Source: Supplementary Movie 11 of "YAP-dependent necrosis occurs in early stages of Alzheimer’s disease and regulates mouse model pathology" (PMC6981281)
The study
The authors study neurons in Alzheimer's disease using mouse models, human brain tissue and neurons derived from human iPS cells. The APP KM670/671NL mutation was introduced into a normal iPS line by genome editing, so normal, heterozygous and homozygous lines share the same background.

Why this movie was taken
It belongs to a set (Movies 7-18) comparing the three genotypes before and after treatments. By file order and supplement numbering it should show heterozygous mutant neurons treated with sphingosine-1-phosphate (S1P, 20 nM, added six days before staining); the available legend is cut off just before this entry, so genotype and treatment are inferred. Red: ER-Tracker Red (endoplasmic reticulum, ER); green: BTA1 (intracellular amyloid beta); overlap looks yellow-orange. The grey background appears to be a transmitted-light image, which the legend does not mention. Single panel, 60x magnification. The methods give one image every 30 min for 48 h, but the file has 32 frames, with no clock or scale bar, so the exact span is unknown.

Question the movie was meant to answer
How do the ER, the amyloid beta signal and the overall state of the treated neuron behave over time?

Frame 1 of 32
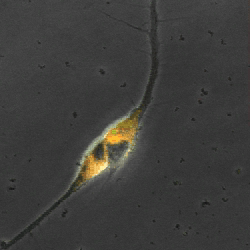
Here is a human iPS-derived neuron, or possibly two lying tightly side by side, probably heterozygous for the APP Swedish mutation and S1P-treated. ER fills the cytoplasm around the nucleus, where it folds new proteins, including APP, and stores calcium. The Swedish mutation is known to favour β-secretase cleavage of APP and so raise amyloid beta output. In other cell types, S1P acts through G-protein-coupled receptors to regulate Hippo-YAP signalling (PMC3655373), which could support survival transcription. The test is whether the treated cell holds its ER and integrity despite its amyloid load, or moves toward a necrosis in which the ER expands and the cell ruptures, as reported for mutant APP neurons (PMC8251586).

For now the cell looks alive and polarised: its spindle-shaped soma is attached and sends out two long, unbroken processes, one with fine side branches. ER-Tracker and BTA1 overlap in the cytoplasm at both ends of the soma, so amyloid lies in or near ER-rich regions, though this resolution cannot place it inside the lumen. Two areas of similar size lack both signals, divided by a thin labelled strand. One is probably a nucleus. The other could be a vacuole, perhaps a swollen ER compartment, or a second nucleus if two closely apposed cells share this outline. Without a nuclear or membrane marker, only later behaviour can help decide, so I call it one neuron for now.

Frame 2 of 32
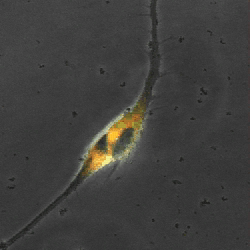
The neuron is alive and motile: its soma has slid a short way along its own axis toward the thicker process, carrying the ER-Tracker and BTA1 signals into that process's base while the opposite process lengthens behind it. The debris on the dish barely moves, so this is real displacement. In other migrating neurons, microtubule motors and actomyosin move the soma this way, and similar forces probably act here, although unequal tension from the two processes could also do it. The fine side branches of the leading process have also been remodelled: the long one has gone and short ones extend elsewhere, which suggests active actin turnover.

The ER keeps its domains at both ends of the soma, still overlapping amyloid, and shows no clear expansion. The larger unlabelled area has changed from a broad wedge to an oval aligned with the cell, without clearly growing. That fits a deformable nucleus carried with the soma, but a pliable vacuole remains possible.

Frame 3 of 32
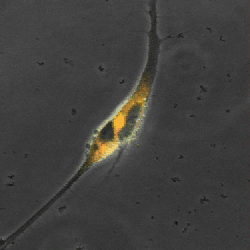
The neuron keeps translocating in the same direction, and its front now advances about twice as far as its rear, even after allowing for a field shift the same way, so the soma stretches into the leading process. ER-Tracker and BTA1 signals reach farther into that process together, meaning ER and the amyloid-associated compartment are carried along with the soma. A thin fibre under the soma lengthens as the cell body pulls away from its far end, as a tethered retraction fibre would. Most fine side branches on the leading process have withdrawn, while one has strengthened near its upper part.

The larger unlabelled area has moved forward with the front and become longer and narrower, with a grainy interior. This favours a nucleus being squeezed forward, though it does not prove it. The smaller area roughly doubles in apparent size, and a tiny unlabelled spot has appeared near the rear. A swelling vacuole could do this, but so could a second nucleus turning or coming into view as overlying ER moves off it, or a region the ER has simply vacated. The outline remains intact, without ballooning or rupture.

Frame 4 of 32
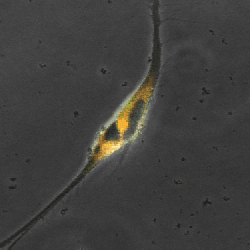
The neuron keeps moving forward, but more slowly and mostly by reshaping. Allowing for a small shift of the whole field, the rear signal barely moves while the ER-Tracker and BTA1 front edges a little farther into the leading process. The soma slims, and several faint fibres now trail beneath it where there was one, as expected if membrane stays tethered at old adhesions. The leading process narrows and loses the side branch that had just strengthened, so that branch was exploratory. The trailing process shows a second strand at its far end, perhaps a branch or a separating neurite.

The larger unlabelled area again shifts forward, keeping its grainy texture, which still favours a nucleus. The smaller area has stopped enlarging, arguing against rapid vacuole growth for now. Small patches beside the brightest ER mass have a higher BTA1-to-ER-Tracker ratio, possibly amyloid outside dense ER, but one frame cannot exclude noise. The neuron remains intact.

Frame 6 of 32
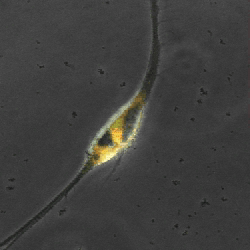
The neuron reverses direction: after one last thin extension of ER-Tracker and BTA1 into the leading process, both signals withdraw from its base, and the soma's contents shift back toward the trailing process. The rear edge hardly moves, so the soma shortens mainly from the front. Such back-and-forth movement is common in migrating neurons and probably reflects a changed balance of tension between the two processes, since the process itself stays attached and unbroken.

ER and amyloid signals retreat together, again suggesting linked or shared compartments. The central ER mass broadens into the rear mass where only a thin strand joined them, more like crowding in a shorter soma than ER ballooning. Both unlabelled areas ride backward without growing, which weakens the case for an expanding vacuole. A BTA1-rich patch beside the central mass is now larger and more coherent, making pure noise less likely, though amyloid accumulation remains unproven. The outline stays intact.

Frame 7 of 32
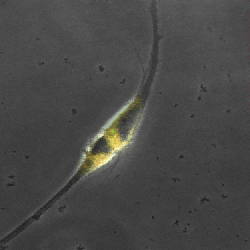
The neuron now carries out the reversal as whole-cell movement: its rear advances into the base of the trailing process while its front withdraws, even though the field shifts slightly the other way. ER-Tracker and BTA1 signals enter that base together, so the former rear now leads. The fibre beneath the soma fades as the cell body moves back over it, and a fine filament appears beside the process being vacated, probably a new retraction fibre, although a new side branch would look similar.

Both labels have dimmed since the start, ER-Tracker by nearly half and BTA1 by about a third. The soma therefore looks richer in BTA1 because ER-Tracker fell faster, not because amyloid rose. Bleaching or dye loss could do this, and softer focus in this frame adds to it. A bright BTA1 punctum in the BTA1-rich patch may be amyloid in a vesicle or aggregate; it needs to persist to be convincing.

The larger unlabelled area shifts back with the soma and relaxes to a slightly broader, still grainy shape, as a deformable nucleus would. The smaller one is modestly larger, which partly reopens the vacuole question, but reshaping of the soma could also explain it. Both processes remain continuous, and the soma shows no ballooning.

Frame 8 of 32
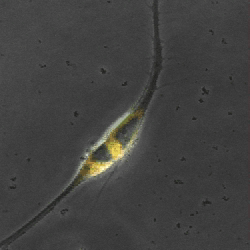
The neuron continues backing into the trailing process, and its formerly leading end now pulls in fastest. After correcting for a small field shift, the ER-Tracker and BTA1 edge retreats well out of the old leading process, while the other end gains only a little, with faint signal entering the trailing process. The soma therefore shortens, probably through contraction at its new rear.

The central ER mass becomes more compact and slightly brighter in ER-Tracker while its BTA1 level stays the same, which fits crowding of ER better than ballooning or amyloid build-up. The larger unlabelled area shortens with the soma, while the smaller becomes more triangular without clear growth, weakening a steadily enlarging vacuole. The BTA1 punctum does not persist, so it offers no support for stable aggregation.

The filament beside the vacated process is gone, and fine protrusions appear along that process, suggesting continued actin remodelling. A fibre beneath the soma is longer and clearer although the cell is moving toward it; it may be an active protrusion rather than a passive retraction fibre. The outline remains intact.

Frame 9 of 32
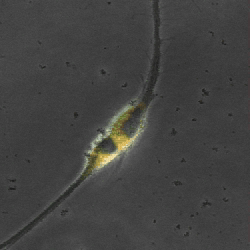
The neuron reverses again, moving its soma back toward the original leading process. Both ends, both unlabelled areas and the ER masses travel that way together, well beyond the slight opposite field shift. ER-Tracker and BTA1 signals leave the trailing process base and regain a little of the other, with the rear moving slightly more, so the soma becomes shorter and stouter. This strengthens the idea of shifting tension between two anchored processes.

The flank beside the smaller area turns uneven as dark granules gather along it. They resemble the debris lying on the dish, so adhering debris is likely, although small blebs or ruffles of the contracting cortex are possible; only spreading, persistent blebs would suggest injury. The long fibre beneath the soma is replaced by shorter ones as the cell moves away, supporting active protrusions over a stretched tether.

The smaller area rounds without clear growth, and the larger stays grainy. The central ER mass spreads toward the flank without obvious ballooning. The BTA1-rich zone beside the larger area broadens and becomes mottled while total BTA1 does not rise, so it is redistributed signal or faster loss of ER-Tracker rather than newly accumulated amyloid.

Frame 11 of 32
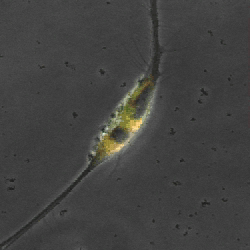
The neuron now commits to the original leading process, first slowly and then in a clear surge. Its front advances much farther than its rear, so the soma lengthens and slims, while the trailing process's base empties of ER-Tracker and BTA1 signal. Traction from the leading process probably outweighs contraction at the rear. A fibre beneath the soma lengthens as the cell leaves, so a stretched tether again fits there. Fine filaments fan from the base of the leading process.

The larger unlabelled area narrows again as it moves forward, like a squeezed nucleus. The smaller one becomes compact and round without growing, which argues against a swelling vacuole.

The mid-soma shifts toward ER-Tracker and then sharply toward BTA1, so redistribution or channel fluctuation remains likelier than steady amyloid accumulation. The rough flank now extends along most of the soma, with more dark bodies that look like adhering debris; some blebbing from cortical stress cannot be excluded. Continued migration and an unruptured outline argue against collapse.

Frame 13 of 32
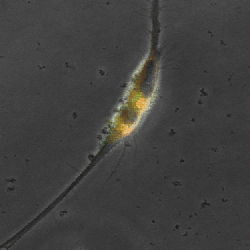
The neuron makes a strong step along its leading process, slow at first and then fast: front, rear and both unlabelled areas advance together, while the trailing process lengthens behind and its base empties of ER-Tracker and BTA1. The rear now keeps pace with the front, so traction ahead is probably joined by rear contraction or adhesion release. Lengthening fibres beneath the departing soma fit stretched tethers.

The larger unlabelled area narrows into the leading process, and a thin ER-Tracker-rich rim now borders its outer side. A nucleus squeezed forward within perinuclear ER fits best, though a vacuole could also displace ER to its edge. The smaller area becomes fainter as labelled cytoplasm appears over part of it, further weakening an expanding vacuole.

Several flank bodies stay fixed to the dish as the soma slides past, so these are adhering debris or deposits rather than blebs. BTA1 dominance in the mid-soma shrinks to a small patch beside the central ER mass, arguing against steady amyloid accumulation. The neuron remains intact, without ballooning.

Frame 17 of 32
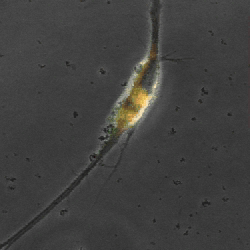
The neuron finishes its forward step mainly by pulling up its rear. The tail of the ER-Tracker and BTA1 signals advances well beyond the slight field shift while the front gains less, so the soma shortens a little. The tail moves early and the front catches up late, then movement slows, probably as actomyosin contraction behind the nucleus is balanced by rear adhesion.

The central and rear ER masses crowd together along one flank, brightest at its edge, though the phase halo adds brightness there. The smaller unlabelled area shrinks to a small patch, which argues against a steadily enlarging vacuole; labelled cytoplasm may simply lie over a compartment that is still there. The larger one keeps its place at the front without growing, still nucleus-like. The BTA1-rich patch beside the central mass blends back into overlap, so it offers no sign of lasting amyloid accumulation.

The fibre beneath the soma thickens and branches toward the trailing process. My purely passive tether reading now looks too simple; it may be becoming a small neurite. Filaments at the leading process base consolidate into one branched protrusion.

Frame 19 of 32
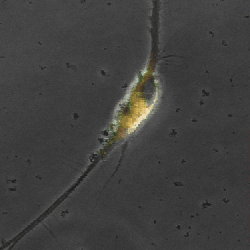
The neuron ends its forward run and backs toward the trailing process, with the front of its cytoplasm giving way early and the rest following. ER-Tracker and BTA1 withdraw from the leading process base while mottled signal re-enters the trailing one, well beyond the slight field shift. This looks like another change in the tension balance between two anchored processes rather than collapse.

The larger unlabelled area moves back and relaxes from a narrow wedge to a broader oval that bows out the flank, without gaining area, as a nucleus leaving a constriction would. A faint, rounded margin begins to lift from the front flank beside it, perhaps a ruffle or a small bleb. The smaller area darkens, then shrinks again. The central and rear ER masses merge more evenly with amyloid still overlapping, without clear ballooning.

The fibre beneath the soma loses its side branch and shortens, weakening my suggestion that it was becoming a neurite. The leading process protrusion splits into shorter filaments, while fine new ones leave the trailing process, probably reflecting actin remodelling.

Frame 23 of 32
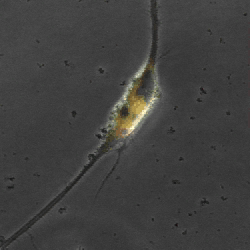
The neuron now pauses its shuttling and mostly reshapes in place. Allowing for the field shift, ER-Tracker and BTA1 waver at the leading process base, while the rear membrane spreads into the angle between the trailing process and the fibre beneath the soma. Thin bridges link the two and rearrange repeatedly before this broader web remains, so the fibre looks like part of an active, probably actin-driven margin rather than a simple tether. At the other end, the thin, rounded margin on the front flank swells outward and then shrinks to a small dark cluster. It behaves like a ruffle or a small, reversible bleb, not a growing balloon.

The larger unlabelled area tapers toward the leading process while its contents shift backward; it regains the area it lost in the retreat without clear net swelling, still nucleus-like. The smaller area becomes darker and larger, peaks irregularly, then compacts into a sharp round spot. This could be a vacuole, a gap between the separating ER masses, or a second nucleus showing through as labelled cytoplasm thins over it. A tiny rear spot is too new to interpret. Amyloid still overlaps ER, and the outline remains intact, without general ballooning.

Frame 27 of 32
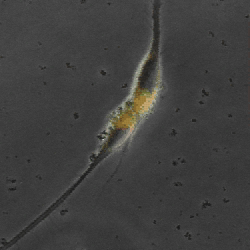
The soma stays intact but strongly reorganises: its two ends move apart, making it about a third longer and slimmer, while its ER draws into two compact lobes at mid-soma separated by a waist. The front extends again into the leading process, and the larger unlabelled area slides with it, enlarging somewhat as the ER strand that bordered it disappears.

The smaller area first enlarges at the flank, then spreads across the soma. An elongated clear area next appears at the base of the trailing process, where the membrane widens around it and ER thins to a strand along one side. The simplest single account is that one compartment slid rearward. The resulting order, clear oval, ER lobe, ER lobe, clear oval, is what two bipolar neurons lying end to end would show, each with its own nucleus. So two overlapped cells sliding apart now seems at least as likely as one neuron with a nucleus and a mobile vacuole, although no membrane between the lobes is visible. ER swelling is possible but less likely, since the soma slims rather than balloons.

ER-Tracker- and BTA1-rich patches separate sharply, then overlap again, fitting movement between channel exposures or redistribution, not lasting amyloid accumulation. The rear web collapses and its fibre fades, so that margin was transient.

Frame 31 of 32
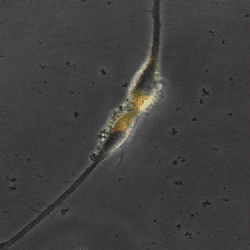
The soma stays intact and settles near its position, but its front briefly yields and recovers. The tapered front first contracts into a blunt shoulder, then narrows again, with faint ER-Tracker-rich signal re-entering the leading process base. This again fits fluctuating tension or cortical contraction rather than collapse. The thin, rounded margin on the front flank, which has come and gone before, expands once more with fine filaments. Its recurrence and small size fit a ruffle or a reversible bleb better than the start of a balloon.

The two ER lobes remain separate, joined by a narrow bridge, and the rear lobe slims instead of ballooning. The clear area beside the trailing process persists and sharpens without obvious expansion, so it is a stable compartment rather than a passing gap. A second nucleus, in a second cell, fits this stability well; a vacuole remains possible. The larger clear area shortens and then lengthens with the front, showing that it is pliable.

A BTA1-rich cap recurs where the front lobe meets the larger area. Local amyloid enrichment is possible, but BTA1 leans slightly frontward in both lobes, so a small mismatch between channels could produce it. Progressive accumulation is not shown.

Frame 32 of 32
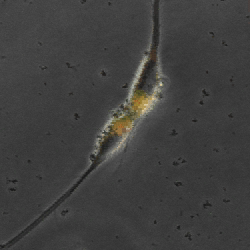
The soma ends the movie intact and still adjusting its shape. Its front slims and straightens into the leading process, where ER-Tracker signal at the base becomes denser, so some ER probably moves forward with the stretching cytoplasm. The larger clear area lengthens with that front, again pliable. The rear ER lobe settles slightly toward the trailing process beyond the small field shift, and the rear outline stretches the same way while the clear area there narrows rather than rounding up. The two ends are thus still easing apart, and neither clear area behaves like a ballooning vacuole. The fibre beneath the soma fades.

Both ER lobes lean toward BTA1 on their front side, and the rear lobe toward ER-Tracker behind. This shared direction suggests a slight offset between the channels rather than local amyloid enrichment.

Across the movie, the ER repeatedly reorganises and overlaps amyloid, without sustained ballooning or rupture. Both labels end at less than half their starting strength, so no amyloid build-up is seen, though bleaching or dye loss could hide a modest one. That fits survival of this neuron, or pair of neurons, but one movie cannot credit it to S1P.

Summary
The ER folds new proteins, including APP, and stores calcium; BTA1 reports amyloid in or near it. Times are frame numbers, because the span is uncertain (about 15.5 h if frames are 30 min apart).

The neuron, or quite possibly two neurons tightly overlapped, stayed alive and motile, shuttling its soma between two attached processes. It moved toward the thicker process (frames 1-4), backed up (6-8), reversed (9), surged forward (11-17), retreated (19), paused (19-23) and then stretched as its two ends moved apart (23-32). Its front ended about 0.8 of a starting soma length ahead, and its rear about 0.4. Competing traction and actomyosin contraction probably drove this. Fine filaments along the processes and beneath the soma kept forming and withdrawing.

The ER moved with the soma and was repeatedly rearranged: two masses around clear areas at first, nearly merged by frame 19, then two compact lobes by frame 27. BTA1 largely overlapped it throughout. Both signals faded by about 55%. The outline never ruptured.

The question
Partly answered. The ER reorganised without sustained ballooning, and a thin rounded margin on the front flank (19-22, 26-32) came and went instead of growing. BTA1 stayed with the ER and did not build up: the BTA1-rich look of frames 7-11 came from ER-Tracker fading faster, and the ratio had returned close to its starting level by frame 13. Because other movies of the set also dim, bleaching or dye loss could mask a small rise. The soma remained attached and unruptured through frame 32.

In Movie 8, labelled as untreated heterozygous neurons, a soma containing a very bright BTA1 mass rounds up by frame 15 and then carries an ER-Tracker-positive balloon and a translucent sac. In Movie 9, labelled untreated homozygous, a clear balloon swells from the soma from about frame 17 as a neurite fragments. Nothing like either happens here. That agrees with protection but does not prove it: this is one field, its treatment and genotype are inferred, and survival is known only to the last frame. Without a nuclear or vacuole marker, limited swelling in the clear areas, especially in frames 23-32, cannot be excluded.

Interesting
First, the soma shuttles between two anchored processes with net forward progress (frames 1-19). This could be a tug-of-war, migration typical of an immature neuron, or two cells pulling on each other. I am confident of the movement, not its cause. Severing one process by laser, or inhibiting myosin II with blebbistatin, would test it.

Second, the internal layout inverts: clear areas lie between ER masses in frame 1, but flank two central ER lobes by frame 27. Two neurons sliding from side by side to end to end would explain this, each with one nucleus; the trailing process also shows two strands at its far end. In Movie 12, packed neurons first look like one labelled mass with several clear ovals and then separate into this same order. A single neuron with a mobile vacuole remains possible, as no boundary between the lobes is visible. A live nuclear dye, a membrane label and z-stacks would decide.

Third, small dark bodies gather along one flank from about frame 9 and persist to frame 32. Several stay fixed to the dish as the soma passes, so adhering debris or deposits are likelier than blebs; material shed by the cell is possible. Membrane and annexin V labels, with extracellular amyloid staining, would help.

